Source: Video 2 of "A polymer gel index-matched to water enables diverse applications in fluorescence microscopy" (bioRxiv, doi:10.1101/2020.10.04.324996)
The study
The authors test BIO-133, a commercial UV-curable polymer, as a material for mounting, growing or enclosing samples (cultured cells, Drosophila tissue, C. elegans) for light-sheet and super-resolution fluorescence microscopy.

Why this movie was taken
It tests the polymer as the window of a simple gravity-driven flow cytometry device. U2OS cells (human cell line) were fixed in paraformaldehyde, stained with the DNA dye DAPI, which marks nuclei, and added to an input reservoir. They pass through an imaging channel 400 µm wide and 142 µm high, sealed by a 50 µm BIO-133 membrane. The microscope (diSPIM, one view, 405 nm excitation) looks through this membrane. The light sheet is held fixed, so every frame shows the same single optical plane, not a projection. Single panel, raw greyscale data: brighter means more DAPI signal. 1000 frames at 50 frames per second (20 ms per frame); the printed clock runs from 0 s to 19.96 s in the frames seen. Scale bar 20 µm.

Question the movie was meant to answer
What do the stained nuclei look like when imaged through the polymer membrane under flow, and how do they move through the imaged plane?

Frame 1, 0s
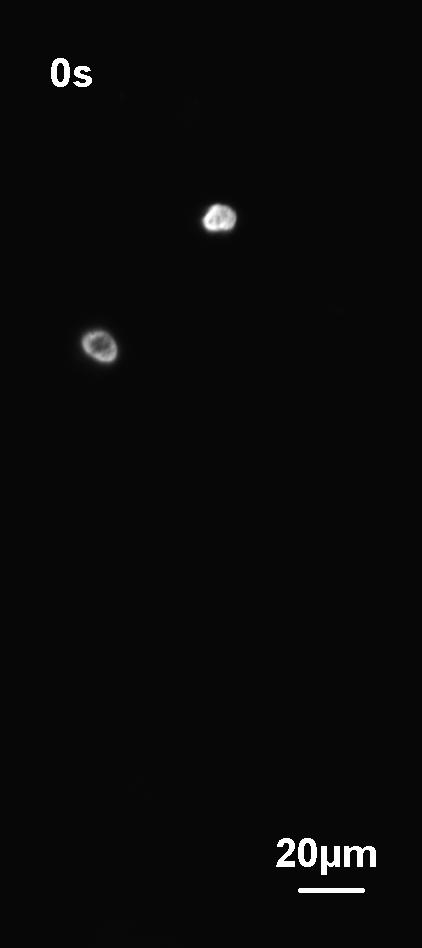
These are U2OS osteosarcoma cells killed and crosslinked by paraformaldehyde, so their chromatin is locked in place and any travel or tumbling will come from the fluid rather than from cell motility. DAPI sits in the minor groove of DNA, preferring AT-rich stretches, and reports where chromatin is dense; cytoplasm and plasma membrane are unlabelled, so each cell's true outline extends invisibly beyond its nucleus. Gravity drives the suspension along the channel, and the fixed light sheet cuts whatever part of a nucleus crosses it. The experiment asks whether chromatin detail survives imaging through the polymer, and how flow carries and turns the nuclei.

Two well-separated nuclei now lie in the plane, about 10 by 8 µm and 12 by 9 µm. That is smaller than the flattened nuclei typical of spread, adherent U2OS cells, probably because detached cells round up, though an off-centre section would also look small. The smaller one is bright and mottled almost throughout, with a slightly indented edge. The other is a dimmer oval with a chromatin-rich rim around a DAPI-poor interior, probably a large nucleolus or several merged in this section, since nucleoli contain little DNA. Neither shows condensed mitotic chromosomes, which fits interphase. A single frame cannot yet show flow speed or direction.

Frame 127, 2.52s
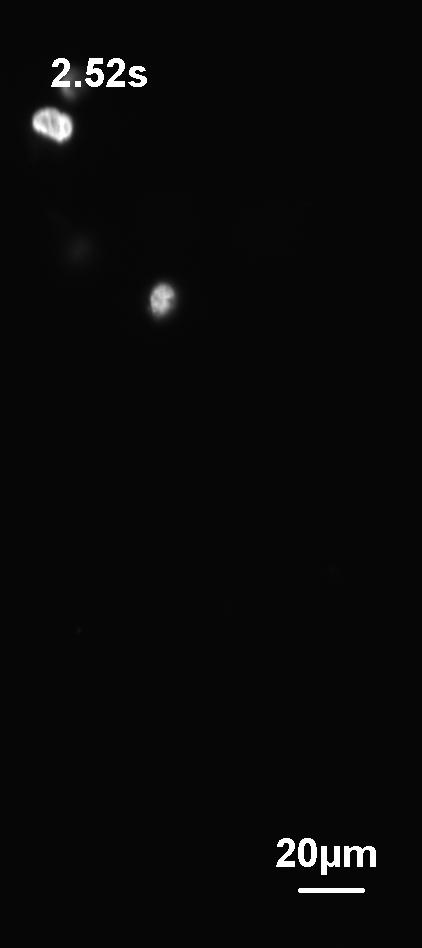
The flow carries every trackable fixed nucleus the same way along the field's short axis while passing it through the light sheet. Speeds in the plane run from about 25 to 130 µm/s. Fast nuclei are in the sheet for only about 0.1 s and the slowest for more than a quarter of a second, so a nucleus appears, sharpens and blurs away rather than streaming across the field: both original nuclei are faint blurs by 0.08 s. That is what a sheet cutting obliquely across the stream would give. The suspension is sparse, and the plane is empty from 1.68 to 1.80 s.

One passing cell is clearly abnormal. From 1.36 to 1.52 s a group of round DAPI bodies, up to several micrometres across, shows very bright caps and rings around dark centres. Nuclear condensation and fragmentation are accepted markers of apoptosis (PMC5590996), so this is probably a cell that died before fixation. A lone, very bright body about 3 µm wide at 2.28 s could be a loose fragment.

Three profiles lie in the plane now. The sharpest nucleus, about 13 µm long, has been moving slowly through the sheet and shows dense chromatin bands separated by DAPI-poor stripes, perhaps nucleoli or envelope folds. A second is notched, probably an invagination. Faint, blurred nuclei lie at the edge of the sheet or outside it, so brightness does not measure DNA content.

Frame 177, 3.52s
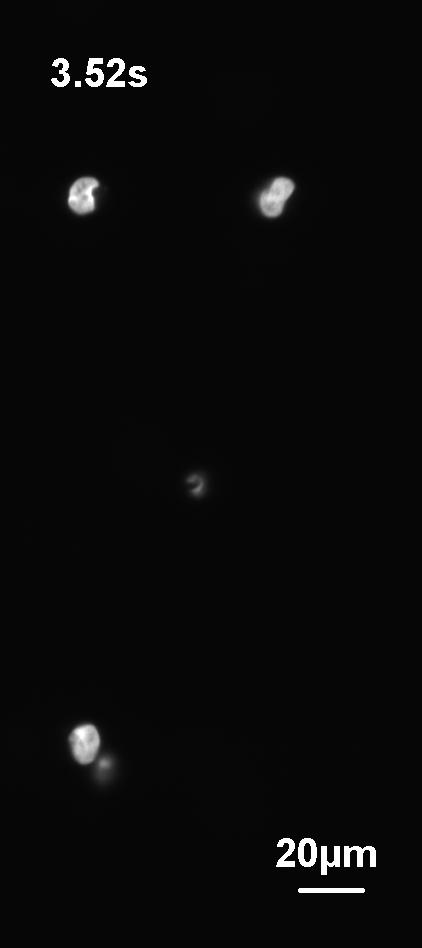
The flow carries slow and fast nuclei through the sheet side by side. The striped nucleus creeps about 3.5 µm between 2.52 and 2.68 s, near 22 µm/s, and is only a faint blur by 2.88 s, while other nuclei crossing in this interval reach about 150 µm/s. In diSPIM the lenses normally sit at 45° to the coverslip normal (PMC5682293), so along-channel flow would move nuclei both within the sheet and through it.

The long axis of the striped nucleus's outline turns by about 25° in that 0.16 s. This is not safe evidence of rigid rotation: its bands tilt less than its outline and change in pattern, and a lopsided nucleus sliding through the sheet would also show a turning outline. Tumbling remains likely in a sheared fluid, but here it cannot be separated from the changing section.

The nuclei now present are new arrivals. One is C-shaped, probably a deep envelope invagination; another is bilobed, either one lobed nucleus or two touching. The small, dim crescent may be a section near a nuclear pole, or a DNA fragment.

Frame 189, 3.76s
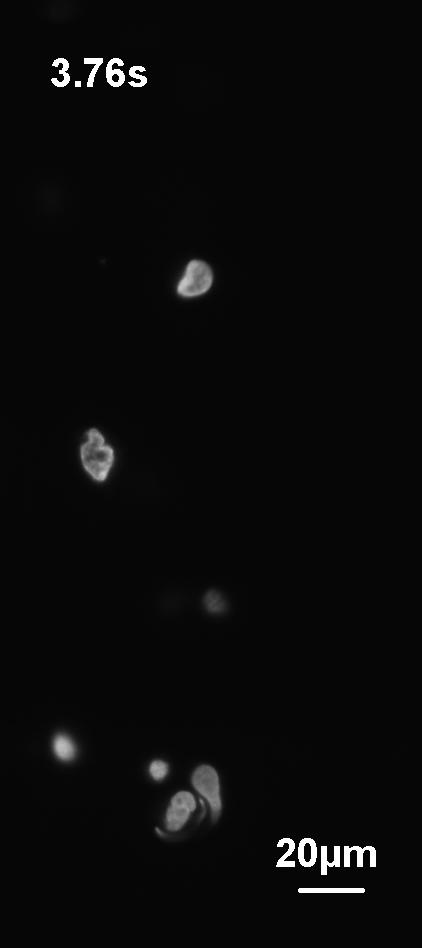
Flow carries every trackable nucleus the same way along the field's short axis, at very different speeds: about 25 µm/s for the slowest and about 140 µm/s for the bilobed one. Slow nuclei stay in the plane longest, as an oblique crossing predicts. Nuclei further upstream generally move faster, probably because the tilted sheet samples different depths of a laminar profile that slows near the walls. The fastest nuclei cover nearly 3 µm per 20 ms, yet their edges are not clearly smeared along the flow, which suggests a shorter exposure.

Successive sections also settle two shapes. The dim crescent fills into a whole notched nucleus, so it was no fragment, and the two lobes join into one nucleus.

A cluster now enters together: an oval nucleus, a tailed one, a small round body and thin curved strands of DNA. The strands may be edges of a flattened nucleus wrapping its neighbour, in a clump or a cell-in-cell arrangement; unlabelled membranes leave this open.

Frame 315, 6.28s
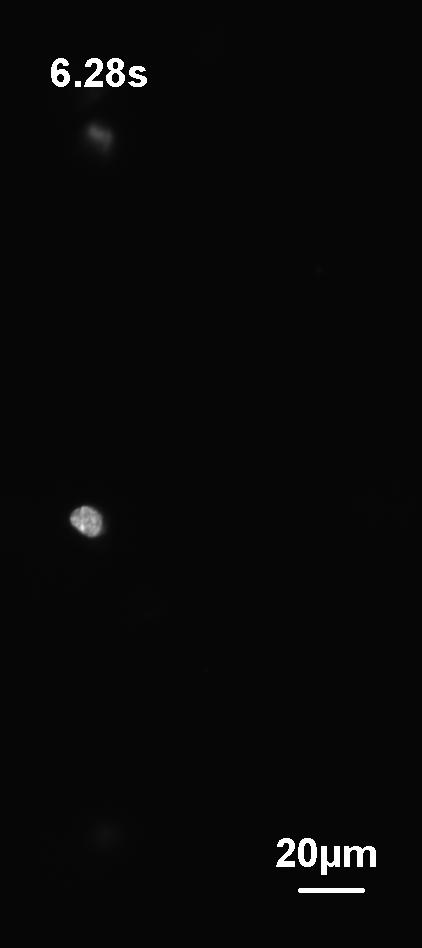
The flow renews the plane at a pace set by position. Most nuclei cross in 0.1–0.2 s, but those at the slow, downstream side stay much longer: one enters near 3.8 s and is still leaving at 4.4 s, drifting at about 25 µm/s. The drift during a crossing is usually 10–17 µm whatever the speed, so nuclei leave by passing through the sheet rather than by running out of the field.

The cluster crosses as a group at roughly 50–60 µm/s and is gone by about 4 s. Its tailed member opens into one dim, dumbbell-shaped nucleus with a narrow waist, bent alongside the oval nucleus without enclosing it in any section. That suits cells clumped side by side better than one nucleus inside another cell, though membranes are unlabelled.

The newcomers are mostly interphase-like: a lobed nucleus at 4.16 s, then different nuclei with a small projecting knob at 5.04 and 5.84 s. Within 0.1 s the second knob merges into the whole round profile, so it is a lobe or bleb of that nucleus rather than a separate micronucleus. A bright, smooth bar about 12 µm long at 6.0–6.12 s, without DAPI-poor patches, may be a metaphase plate seen edge-on or a flattened, condensed nucleus.

The one sharp nucleus now, about 10 µm across, shows fine chromatin mottling and one dense spot near its edge, perhaps heterochromatin. Fixation holds this pattern.

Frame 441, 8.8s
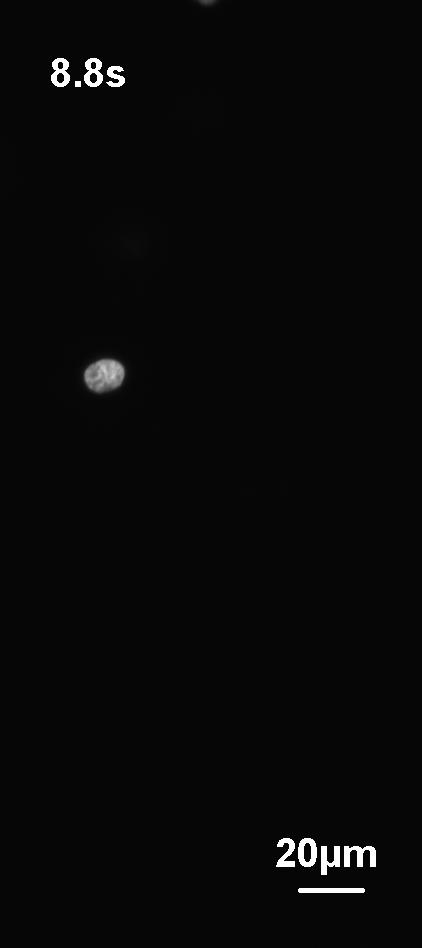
The flow keeps renewing this sparse suspension, emptying the plane at 6.64–6.72 and 8.72 s. Tracked nuclei still move one way at about 40–120 µm/s and last from 0.1 to 0.5 s in the sheet. The sharp nucleus now entered after the 8.72 s gap, so it is not the one seen at 8.4 s.

Two arrivals are broken DNA rather than nuclei. At 6.36–6.48 s a loose group of bright DAPI bodies and fine granules crosses, and at 7.12–7.2 s a row of small spots gives way to one compact body about 3–4 µm long. Each is followed from entry to exit and no ordinary nucleus appears with the spots, so a glancing cut through surface heterochromatin is unlikely. Apoptotic fragments are the best guess, with micronuclei from a ruptured cell possible.

At 8.4 s a 15 µm nucleus carries a smooth, round body about 4 µm across and much brighter than its chromatin. With both in focus, that contrast suggests tightly packed DNA, probably a condensed micronucleus or an attached or engulfed apoptotic body; it stays bright at 8.44 s as the nucleus beside it dims. The nucleus itself keeps an interphase texture with DAPI-poor patches, probably nucleoli, as does the 12 µm oval now. All this damage or condensation would predate fixation.

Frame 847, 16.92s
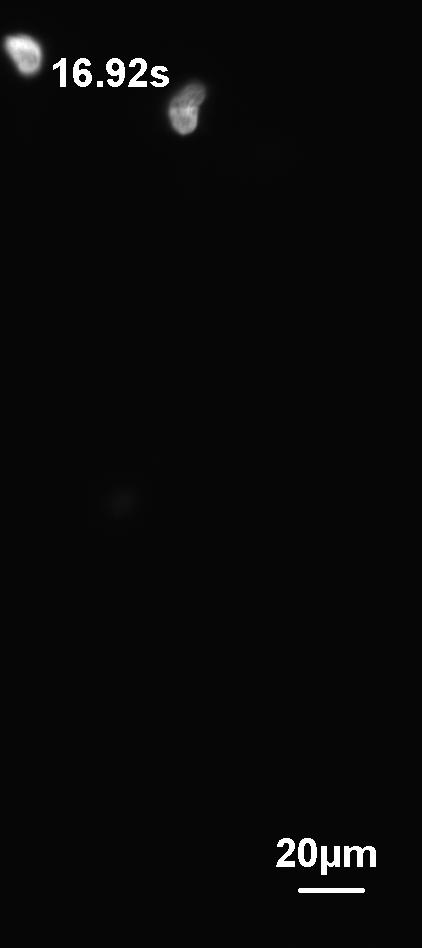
The flow delivers fixed cells steadily through these eight seconds, as a sparse suspension that empties the plane at 9.64–9.8 and 13.0 s. Nuclei keep moving the same way at about 20–125 µm/s, still ordered by position.

Some cells travel in contact. Two nuclei enter at 9.84 and 9.92 s and drift together at roughly 17–24 µm/s with centres about 13–15 µm apart, which suits two adhering cells or one binucleate cell; membranes are unlabelled. The larger reaches about 14 µm with a chromatin rim and DAPI-poor interior before it blurs at 10.16 s.

Dead cells pass too. A granular clump crosses at 11.8–11.92 s, and from 12.12 to 12.56 s a group of at least five smooth, very bright bodies, 2–4 µm across, moves beside an intact nucleus. Packed into about 10 µm, they look like the fragmented nucleus of one apoptotic cell.

A nucleus that enters at 11.68 s with a bright part and a dim part, divided by an abrupt step, fills into one whole lobed nucleus about 15 µm across by 11.84 s. The profile now, about 15 µm long with a brighter lobe joined to a dimmer, faintly striped one, first appears only just before this. It is therefore probably also a single nucleus partly in the sheet, though overlap or motion during readout could also give a step. Its wedge-shaped neighbour has a bright margin, but single sections cannot separate dense chromatin from orientation. Neither shows recognisable mitotic chromosomes.

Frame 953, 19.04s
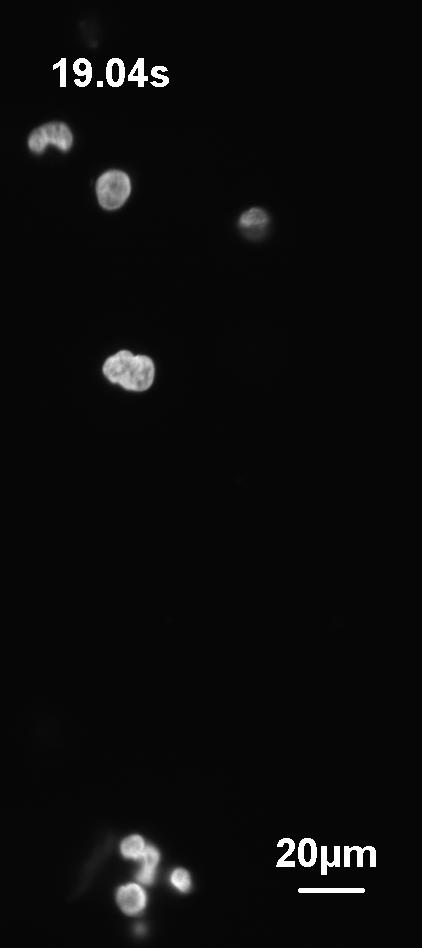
The flow still carries nuclei at about 20–120 µm/s, and it now brings a real cell aggregate. From 18.6 s at least six DAPI bodies pass through the sheet in contact or within a few micrometres of each other, moving together. Followed through successive sections, most fill out to about 8–13 µm with ordinary mottled chromatin, and one long, bent nucleus curves between its neighbours near 19 s. They are therefore mostly clumped, intact nuclei seen in partial section rather than pyknotic ones.

A very faint curved band precedes the group. It appears at 18.04 s, grows from about 8 to 30 µm long and drifts at roughly 30–40 µm/s beside the bodies. It remains in the sheet for about a second, several times longer than a nucleus at that speed, so it is probably the cut edge of an extended film or ribbon rather than a thin thread. Its signal is only about a tenth of a nucleus's. Spilled DNA, which is sticky and known to clump suspensions, is possible, but so are stained debris and an autofluorescent fibre.

A hollow DAPI ring about 4 µm wide at 18 s lasts barely three frames of this record and is probably a micronucleus or apoptotic body. Dark stripes across one nucleus near 17.68 s come and go within about 0.1 s, so they are better read as sheet shadows than chromatin bands. The C-shaped and 16 µm lobed nuclei now keep their interphase mottling.

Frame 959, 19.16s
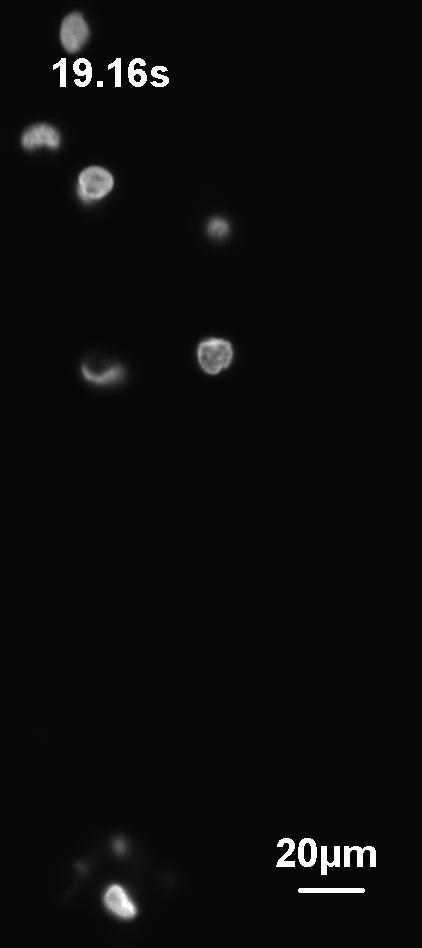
The oblique flow is optically sectioning several rigid, fixed nuclei in turn. One nucleus enters half-formed at 19.04 s, fills out, shrinks and is a faint disc by 19.16 s, moving about 11 µm in the plane meanwhile. That is close to a nuclear diameter, as a sheet tilted roughly 45° to the flow would predict. The lobed nucleus ends as a hollow crescent, so its far side is probably cupped or deeply invaginated; the shape is sampled, not deforming. A newcomer goes from notched and two-toned to whole, so the two-toned profile at 16.92 s may likewise have been one nucleus entering the sheet.

Speeds again rise upstream, from about 23 µm/s for the C-shaped nucleus to about 90 µm/s, supporting a laminar gradient. The cluster's trackable bodies share about 25–35 µm/s, roughly half the lobed nucleus's speed at a similar upstream position. That fits an aggregate, perhaps slowed near a side wall. Most of its bodies fade as they leave the sheet, without visibly dispersing.

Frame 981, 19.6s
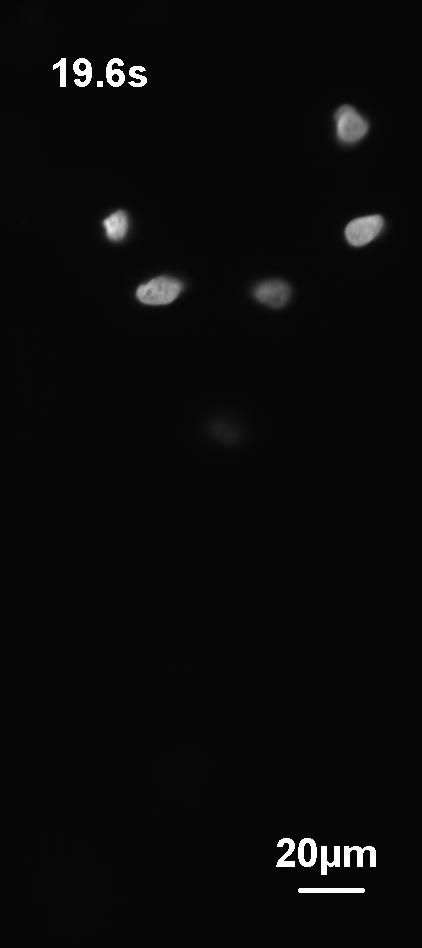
The flow clears one group of fixed nuclei from the sheet and delivers another, and two crossings are followed cleanly from entry to exit. A 13 µm nucleus enters dim, becomes bright and mottled, then fades to a blur within about 0.16 s, drifting about 17 µm; a 10 µm nucleus does much the same in about 0.16 s over 14 µm. Drifts slightly above a nuclear diameter fit oblique crossing of a sheet of finite thickness, so the brightening is sectioning, not a DNA change.

The C-shaped nucleus splits into two horns, and a newcomer passes from whole to deeply notched, again suggesting invaginations. As the slow nucleus at the field's edge fades, a very bright body about 4 µm across appears against it and stays bright for a further 0.1 s, perhaps an attached micronucleus or apoptotic body.

Few nuclei are in focus at 19.44 s, when this bright body, a fading nucleus and a new arrival remain, before five interphase-like nuclei gather by 19.6 s. The downstream arrivals move at about 45–80 µm/s and the upstream ones at roughly 95–125 µm/s, so they are probably not one aggregate. The earlier cluster leaves focus by 19.24 s.

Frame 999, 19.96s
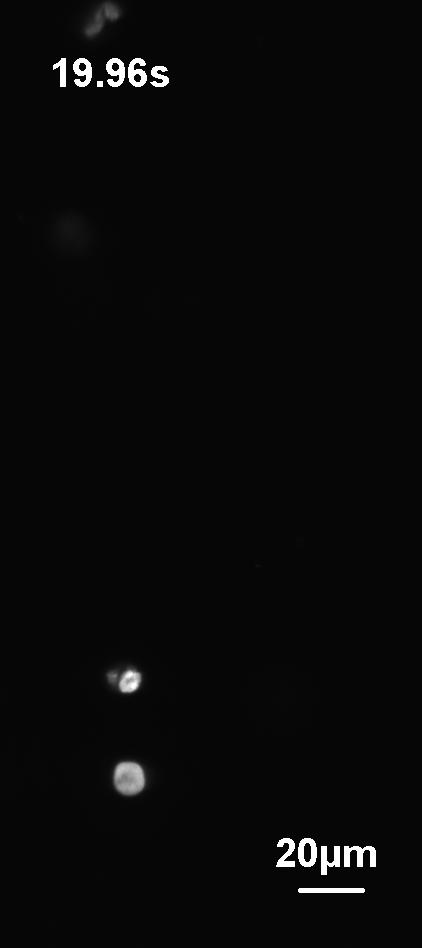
Laminar flow carries the last fixed nuclei through the sheet, with position setting both speed and dwell time. The five nuclei from 19.6 s move independently: two neighbours close from about 34 to 27 µm apart as the upstream one travels at roughly 120 µm/s and the other at 60 µm/s, so they are not attached. The most downstream nucleus, at about 40 µm/s, stays in focus until 19.84 s, long after the fast ones fade. Its mottled section shrinks to a few dense patches, probably a glancing cut near its surface, while the oval nucleus exits as two lobes, suggesting a contoured underside.

Two round nuclei follow at about 50 and 100 µm/s; only the slower remains, 10 µm across and finely mottled. Nearby, a 7 µm, very bright body with dark gaps and a dim satellite is probably pyknotic or apoptotic, though it is still entering and may be a partial section. Speeds still span nearly the early range. Compared at the same positions, however, nuclei late in the recording run roughly a tenth slower than at the start, a small decline that would fit a gravity head slowly draining.

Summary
Gravity-driven flow carries paraformaldehyde-fixed U2OS cells through a stationary light sheet, and DAPI shows only the chromatin slice in the sheet. The cells are dead, so movement comes from the fluid and most brightness or shape changes from sectioning. Interphase-like nuclei about 8–16 µm across arrive sparsely, with about three in the plane at a time and none at moments such as 1.68, 6.72 and 9.7 s. All 215 tracked objects drift the same way along the field's short axis, mostly at 20–140 µm/s. Speed depends strongly on position, from about 25 µm/s at the downstream side to about 120 µm/s upstream, and so does dwell time, from over 0.5 s to about 0.1 s. Drift per crossing stays near 13 µm, about one nuclear diameter, as an oblique sheet predicts. Fragmented, probably apoptotic nuclei pass at 1.4, 6.4, 7.2 and 12.1–12.6 s, and clumped cells at 3.76 and 18.6–19.2 s. At matched positions the flow slows by roughly a tenth over the recording.

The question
Appearance is clear: in-focus nuclei seen through the membrane show sharp outlines, mottled chromatin and DAPI-poor interiors (0, 3.76, 8.8 and 19.16 s), with no obvious smearing even in fast ones. Without a matched recording lacking the polymer, however, the movie cannot measure what the window costs in resolution. Movement is also clear: nuclei share a direction but not a speed, and enter, fill out and fade. The speeds fit a parabola rising from zero at one edge of the field to a maximum roughly 100 µm upstream. If the sheet is tilted about 45°, as diSPIM lenses usually are (PMC5682293), that is about 70 µm of depth, close to half the 142 µm channel height, so the sheet probably samples the laminar profile from a wall to mid-channel. Through-plane velocity itself is only inferred. The outline of one nucleus turns at 2.52–2.68 s, but successive sections cannot separate tumbling from sectioning.

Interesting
First, many nuclei are notched, lobed or C-shaped (3.76 and 19.16 s). Deep envelope invaginations are likely, but whether they pre-existed or formed as cells detached and rounded is unknown. Lamin staining and stopped-flow volumes of matched adherent and suspended cells, fixed before and after detachment, would test this.

Second, compact DAPI-bright bodies occur in two settings. Groups of caps, rings and round fragments (1.4 and 12.1–12.6 s) are probably apoptotic, with fair confidence. Single bright bodies against otherwise ordinary nuclei (8.4 and 19.4 s) could be condensed micronuclei or attached apoptotic bodies. The knob at 5.84 s belongs to its nucleus. Lamin, centromere and cleaved caspase-3 labels would separate these.

Third, cells sometimes travel in clumps (3.76 and 18.6–19.2 s), and a very faint, extended band accompanies the later one. Spilled DNA could bind cells together, but stained debris or a fibre is as likely. Confidence is low. DNase treatment before flow, an unstained control and membrane-labelled volumes would discriminate.

